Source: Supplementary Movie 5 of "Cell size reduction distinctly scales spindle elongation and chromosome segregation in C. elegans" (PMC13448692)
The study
The authors follow spindles and chromosomes in dividing cells of C. elegans embryos from the 2- to the 64-cell stage, using live imaging, laser cutting, electron tomography and modelling.

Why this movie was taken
It is an example of the laser-cutting experiments, in which a femtosecond laser severs microtubules in a chosen part of one spindle. The embryo is wild type in the sense of no RNAi. The strain used (SA250) carries mCherry on γ-tubulin (spindle poles) and on histone (chromosomes), and GFP on β-tubulin (microtubules). The movie is a single grey panel, apparently the mCherry channel, though the caption does not say. Imaging is spinning-disk confocal, z-stacks with 1 µm spacing. The cut, between a pole and the chromosomes, is at t = 0 s and is marked by two red arrows. The yellow box probably marks the targeted spindle, as in a related figure. The printed clock runs from -27 to 102 s, about 3 s per frame on average. Scale bar 10 µm. The cell stage is not stated; it may be the 16-cell stage.

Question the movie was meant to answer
How do the spindle poles and the chromosomes of the targeted spindle move before and after the cut, if they move at all?

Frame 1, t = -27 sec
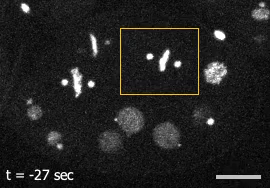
Each dividing blastomere builds a spindle in which two centrosomes, marked here by γ-tubulin, nucleate microtubules inward to the chromosomes and outward toward the cortex. C. elegans chromosomes are holocentric, so kinetochores bind microtubules along their whole length, and sister chromatids line up as a flat plate. In the one-cell embryo, cortical dynein pulls the poles outward in anaphase, while midzone microtubules between the separating chromatids can resist or push. How these forces are shared in the smaller, later cells is less clear. Cutting between one pole and the chromosomes tests this: the direction in which poles and chromatids move afterwards should show whether that link was carrying tension or compression, or was dispensable.

The boxed spindle is intact and in metaphase: its histone-labelled chromosomes form a single compact plate about 5 µm long, perpendicular to the spindle axis and midway between poles roughly 6.5 µm apart, so the two sides appear balanced. The microtubules themselves are not visible, consistent with the mCherry channel. One neighbour also has a metaphase plate, with one pole in view. A second, broader one has both poles in view, but chromosomes at one end of its plate are still loose, so it is in late prometaphase. Another nucleus has clumpy, condensing chromatin typical of prophase. Several others hold diffuse histone in round nuclei, probably interphase, so lineages are cycling out of step. The small, very bright ovals may be polar bodies.

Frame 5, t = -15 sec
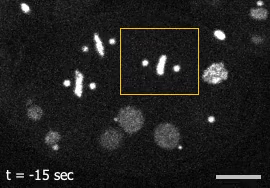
The targeted spindle is still whole and in metaphase. Its poles ease apart from about 6.4 to 7 µm, mostly in one early step, then hold. The plate straightens and stays single and roughly midway between them, so sister chromatids have not visibly separated. Some of the lengthening could be the spindle tilting into the imaging plane. Spindle and plate also drift together by about 1 µm and rock by roughly 10°, as expected if spindle microtubules couple them while astral forces or cytoplasmic movement shift the whole unit.

The broader neighbouring spindle is congressing its last chromosomes: those loose at one end of its plate are gathered into a more compact bar within about 10 s, while its pole spacing stays near 6 µm. Kinetochore microtubules and chromosome-bound motors probably do this. The other neighbour now shows both poles, probably by moving into focus.

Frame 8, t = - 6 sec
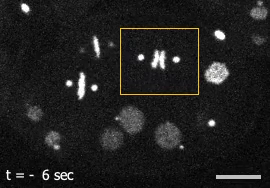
The targeted cell enters anaphase before the cut: its single metaphase plate broadens, splits first at its ends by -9 s, and by -6 s is two sister plates about 1.5–2 µm apart, still close or touching near the middle. Such a synchronous split fits the known trigger, in which APC/C activates separase and separase cleaves cohesin.

The poles part at the same time, slowly at first and then faster, from about 7.1 to 7.9 µm. Each sister plate lies about 3 µm from its pole; allowing for the original plate's thickness, that distance has shortened little. Chromatids therefore seem to move outward largely with their poles, so the cut will test a spindle already elongating. Whether the poles pull or the midzone pushes cannot be told yet. The whole spindle also drifts about 1.5 µm, still acting as a unit.

The broad neighbour keeps a single plate with poles near 6 µm, so anaphase onset is set cell by cell.

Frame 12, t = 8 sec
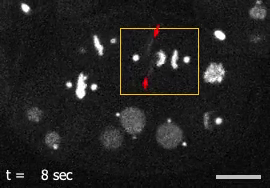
The cut shows that the link between pole and chromosomes was under tension, because its two sides recoil. Up to 0 s the spindle elongates symmetrically: poles part from 7.9 to 9.1 µm and sister plates from just under 2 to 3 µm, with each plate still 3–3.2 µm from its pole. By 8 s the freed pole has moved about 1.6 µm, mostly outward, and lies 5.7 µm from its chromatids, probably pulled by cortical dynein on its astral microtubules.

The chromatids on the cut side do not follow. They shift about 1.2 µm the other way, together with their sisters and, slightly less, the intact pole. The whole spindle was already drifting that way by over 0.5 µm just before the cut, so the pole's reversal and the widening gap are the firmer evidence for recoil. The sister gap stalls at 3 µm: the midzone probably couples the sisters, and any push it makes is too weak to separate them just now. Both plates were already bowed slightly toward each other before the cut; by 5 s the cut-side one bows about twice as deeply, as expected if poleward pull on it was lost. The intact-side link shortens from 3.0 to 2.7 µm.

Beside the prophase cell, another spindle comes partly into view, with one pole facing a bar of chromatin.

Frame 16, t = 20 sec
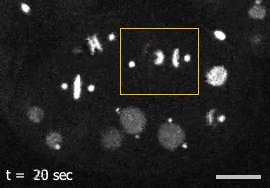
The freed pole spends most of its outward pull by 14 s, reaches its farthest at about 17 s, with the poles 12.6 µm apart, and by 20 s has begun to edge back (12.4 µm). Since 8 s it has moved about 1.7 µm, largely sideways, while the intact pole hardly moves. With its link to the chromosomes gone, the pole was probably following whichever part of the cortex pulled hardest, and that outward pull is no longer winning.

The sister chromatids start separating again after about 11 s, from 3.0 to 3.6 µm. By 20 s the cut-side plate has slipped slightly back toward its lost pole, still bowed and over 6 µm away. The midzone may now be pushing, though regrown microtubules could also be pulling. On the intact side the link is now about 2.5 µm, 0.5 µm shorter than at the cut, so those chromatids have gained a little on their pole.

The upper neighbour enters anaphase: its plate frays at 17 s and is X-shaped by 20 s, its ends parting before its middle, as in the target before cutting. The broad neighbour draws in a few chromosomes that still protruded at 8–11 s, completing its congression.

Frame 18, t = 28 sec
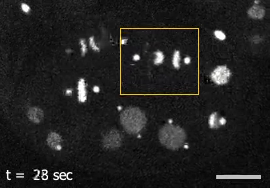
The freed pole swings back. From 20 to 28 s it moves about 1.8 µm inward and back onto the spindle axis, cutting its distance to the nearest chromatids from about 6.3 to 5 µm and pole spacing from 12.4 to about 11.3 µm. Regrown microtubules have probably rebridged the gap and are reeling the pole in, though fading cortical pull or tilt could contribute. The cut-side chromatids stay put and bowed, so most closure comes from the pole. Sisters still part slightly, to about 3.9 µm, consistent with midzone pushing.

The upper neighbour's sisters separate fully by 23 s. Between 23 and 28 s its near pole jumps over 2 µm outward, while both plates and the far pole shift about 1.4 µm the other way. This matches the target's recoil. Haze also brightens in that gap as much as it did along the target's cut, and the clock pauses for 5 s here just as it did at the marked cut. This spindle was therefore very probably cut too, although the caption mentions only one. It offers a second, unannounced trial of the same experiment. The broad neighbour's plate remains single.

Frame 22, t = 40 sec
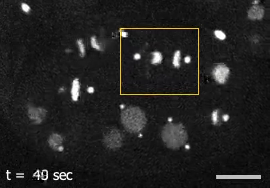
The sister chromatids keep separating even though the freed pole stops approaching. Between 28 and 40 s the cut-side plate, still bowed, creeps about 0.5 µm toward that pole, mostly after 34 s, widening the sister gap from about 3.9 to 4.4 µm. The poles stay roughly 11.2 µm apart, so the remaining gap to the freed pole shortens to about 4.4 µm by chromatid movement. The intact-side link holds near 2.4 µm. Midzone pushing could drive this, but regrown microtubules pulling on the cut side would look the same.

The upper neighbour, probably also cut, favours the midzone. Its sisters stall at about 2.4 µm until 31 s, as the target's did after its cut, and then part to about 3.3 µm by 40 s, although its freed pole swings about 1.5 µm sideways and remains over 6 µm from the nearest chromatids.

The broad spindle drifts about 1.5 µm as a coupled unit, still in metaphase. The prophase chromatin begins to draw in, its outline in the focal view falling from nearly 17 to about 14 µm², mainly around 34–37 s; its nuclear envelope may be breaking down, but nothing here marks the envelope. In one of the large, diffuse nuclei the two centrosomes are migrating apart around the surface, from about 155° to 165°.

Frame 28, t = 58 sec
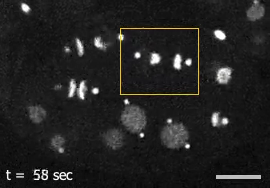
The broad spindle, which shows no recoil, now enters anaphase. Its plate thickens by 49 s, parts first at its ends by 52 s, and forms two sister plates by 55 s. By 58 s the sisters are about 2.1 µm apart and the poles have parted by a similar amount, from about 6.4 to 8.3 µm, the first 0.7 µm of it before the sisters visibly split. Each pole-to-chromatid distance stays near 3 µm, so spindle elongation accounts for nearly all of the separation so far.

In the target, sisters part more slowly, from about 4.4 to 5 µm, while the poles stay about 11.3 µm apart. The cut-side gap shortens to 4 µm; the intact link holds at 2.4 µm. Midzone pushing and regrown microtubules still fit. Both chromatid masses become more compact.

The upper neighbour's displaced pole swings back toward the spindle axis while its chromatids creep outward, so the gap between them closes from about 6.4 to 5.3 µm and the sisters part to 4.4 µm. Its pole thus makes a return like the target's, but later, and chromatid movement does about half of the closing.

The prophase cell's chromosomes now surround a darker centre, probably a prometaphase ring. In one large, diffuse nucleus the two centrosomes reach opposite sides, the arrangement a bipolar spindle needs.

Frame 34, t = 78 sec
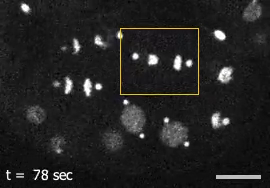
The target spindle now elongates as one unit. From 58 to 78 s its poles part from about 11.4 to 12 µm, mostly by 69 s, and its sisters from 5 to 5.5 µm. The cut-side link stays near 4 µm and the intact one near 2.5 µm, so the cut-side chromatids and pole move outward together. The regrown bridge, if that is what joins them, has stopped shortening, which leaves midzone extension or renewed cortical pulling on the pole as the likelier drivers. The upper neighbour behaves similarly: sisters part from 4.4 to about 5.2 µm while the displaced pole stays nearly 5 µm from its chromatids.

The broad spindle adds a second component to its early elongation. Its sisters gain about 2.1 µm (2.1 to 4.2) but its poles only 1 µm (8.3 to 9.3), as both pole-to-chromatid links shorten from about 3 to 2.5–2.7 µm: chromatids also approach the poles (anaphase A). A study of the first divisions, from 1 to 64 cells, found that this share grows as cells get smaller (PMC12621997). The target's intact side made a similar shortening, 3.0 to 2.5 µm, at about the same time after anaphase onset, so that half behaved normally and its 2.5 µm link is a fair reference for the cut side.

The presumed prometaphase chromosomes gather into a more compact mass, probably congressing.

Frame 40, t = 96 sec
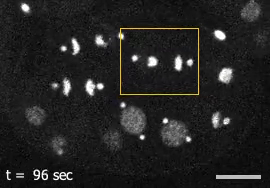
The target is finishing a slow anaphase, and its chromatids still move with their poles. From 78 to 96 s sisters part only from about 5.5 to 5.8 µm and poles from 12.0 to 12.3 µm, while the cut-side and intact links hold near 4 and 2.5 µm. The upper neighbour slows similarly, its sisters reaching about 5.5 µm. Neither cut-side link recovers a normal length, so separation does not require it; slow midzone extension or weak cortical pulling could drive this.

In the broad spindle, sisters and poles each gain about 0.8–1 µm, to roughly 5.2 and 10.1 µm, with little further link shortening. Its chromatid approach to the poles was therefore brief. It gets this far about 45 s after onset; the target needed a little over 70 s, suggesting the cut slowed separation, although cell size may differ.

Two large nuclei still have diffuse histone but carry centrosomes on roughly opposite sides. One centrosome slides about 1 µm around its nucleus, mostly after 87 s, probably moved by dynein as these cells prepare to divide.

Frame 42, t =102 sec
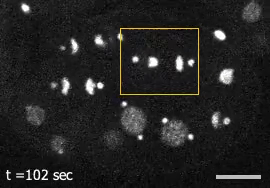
The target has almost stopped elongating. Its sisters (5.8 to 5.9 µm) and poles (12.3 to 12.4 µm) change within measurement error, and the links stay near 4 µm on the cut side and 2.6 µm on the intact side. The upper neighbour barely changes either, while the uncut broad spindle still adds about 0.2–0.3 µm between sisters. Overall, the cut released tension and briefly stalled separation, but the chromatids resumed parting although the cut-side link stayed long. That favours midzone extension as a contributor to anaphase, but does not exclude regrown microtubules or cortical pulling, since neither is visible here.

The two large nuclei continue preparing to divide. Each centrosome pair turns by roughly 5–7° around its nucleus: in one cell both centrosomes shift in the same rotational sense, and in the other one slides about 0.7 µm while its partner hardly moves. Dynein at the nuclear envelope or cortex probably drives this, setting the future spindle axis. Their histone remains diffuse, so they have not visibly entered mitosis.

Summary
Each blastomere builds its own spindle. Centrosomes connect to chromosomes through microtubules not visible here; astral pulling and midzone pushing are the known candidate forces for separating them. The target holds a metaphase plate from -27 s, with poles 6.4–7 µm apart, and enters anaphase between -9 and -6 s. By 0 s its poles are about 9 µm apart and its sister plates 3 µm, with both pole-to-chromatid links near 3 µm. After the cut, the freed pole recoils outward and the cut-side chromatids shift toward their sisters, so separation stalls until about 11 s. The freed pole swings out until about 17 s (poles 12.6 µm), then returns by 28 s (11.3 µm). Sisters resume parting, reaching 5.5 µm at 78 s and 5.9 µm at 102 s, when elongation nearly stops. An upper neighbour enters anaphase at 17–23 s and recoils between 23 and 28 s, with haze in the gap like that along the marked cut, so it was very probably cut too. A broad neighbour that shows no recoil divides at 52–58 s. In a large, diffuse nucleus, two centrosomes migrate to opposite sides.

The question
The movie clearly shows how poles and chromosomes move in the focal view, and partly shows why. Before the cut, poles and sisters part together (-6 to 0 s). Afterwards, the freed pole jumps outward while both sister plates and the intact pole shift the other way (0–8 s), so the severed link carried tension; some of that shift continues an earlier drift. The freed pole then comes back (20–28 s), and sisters gain almost 3 µm in total by 102 s. The cut-side link stays near 4 µm from 58 s, against about 2.5 µm on the intact side, a length the uncut neighbour also reaches, so a normal-length link is not required. Midzone pushing is favoured, but invisible regrown microtubules could pull. The evidence is one marked spindle plus one apparently cut neighbour, with an uncut spindle in the same embryo but no matched control.

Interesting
1. Cut-side chromatids end as a compact, rounded mass, while their intact-side sisters remain a bar (78–102 s). The upper neighbour shows a weaker, bent version of the same asymmetry; both uncut sisters stay bar-shaped. Microtubules on the pole side may hold holocentric plates spread. Moderately sure; tilt or laser damage could contribute. Test: measure plate shape in 3D after cuts on alternate sides and off-target irradiation.

2. The freed pole returns in the target and, after 43 s, swings back toward the axis in the upper neighbour, where chromatid movement does about half of the closing. Regrown microtubules may reel it in. The return is fairly certain, the cause is not. Test: image GFP-tubulin and its recovery, re-cut the gap, or reduce cortical pulling by depleting GPR-1/2.

3. Plates part at their ends before their middles in all three spindles whose anaphase onset is visible. Outer chromatids may lose cohesion first or feel different forces. Fairly sure of the pattern, unsure of the cause. Test: fast 3D imaging with a cohesin marker, and midzone perturbation.

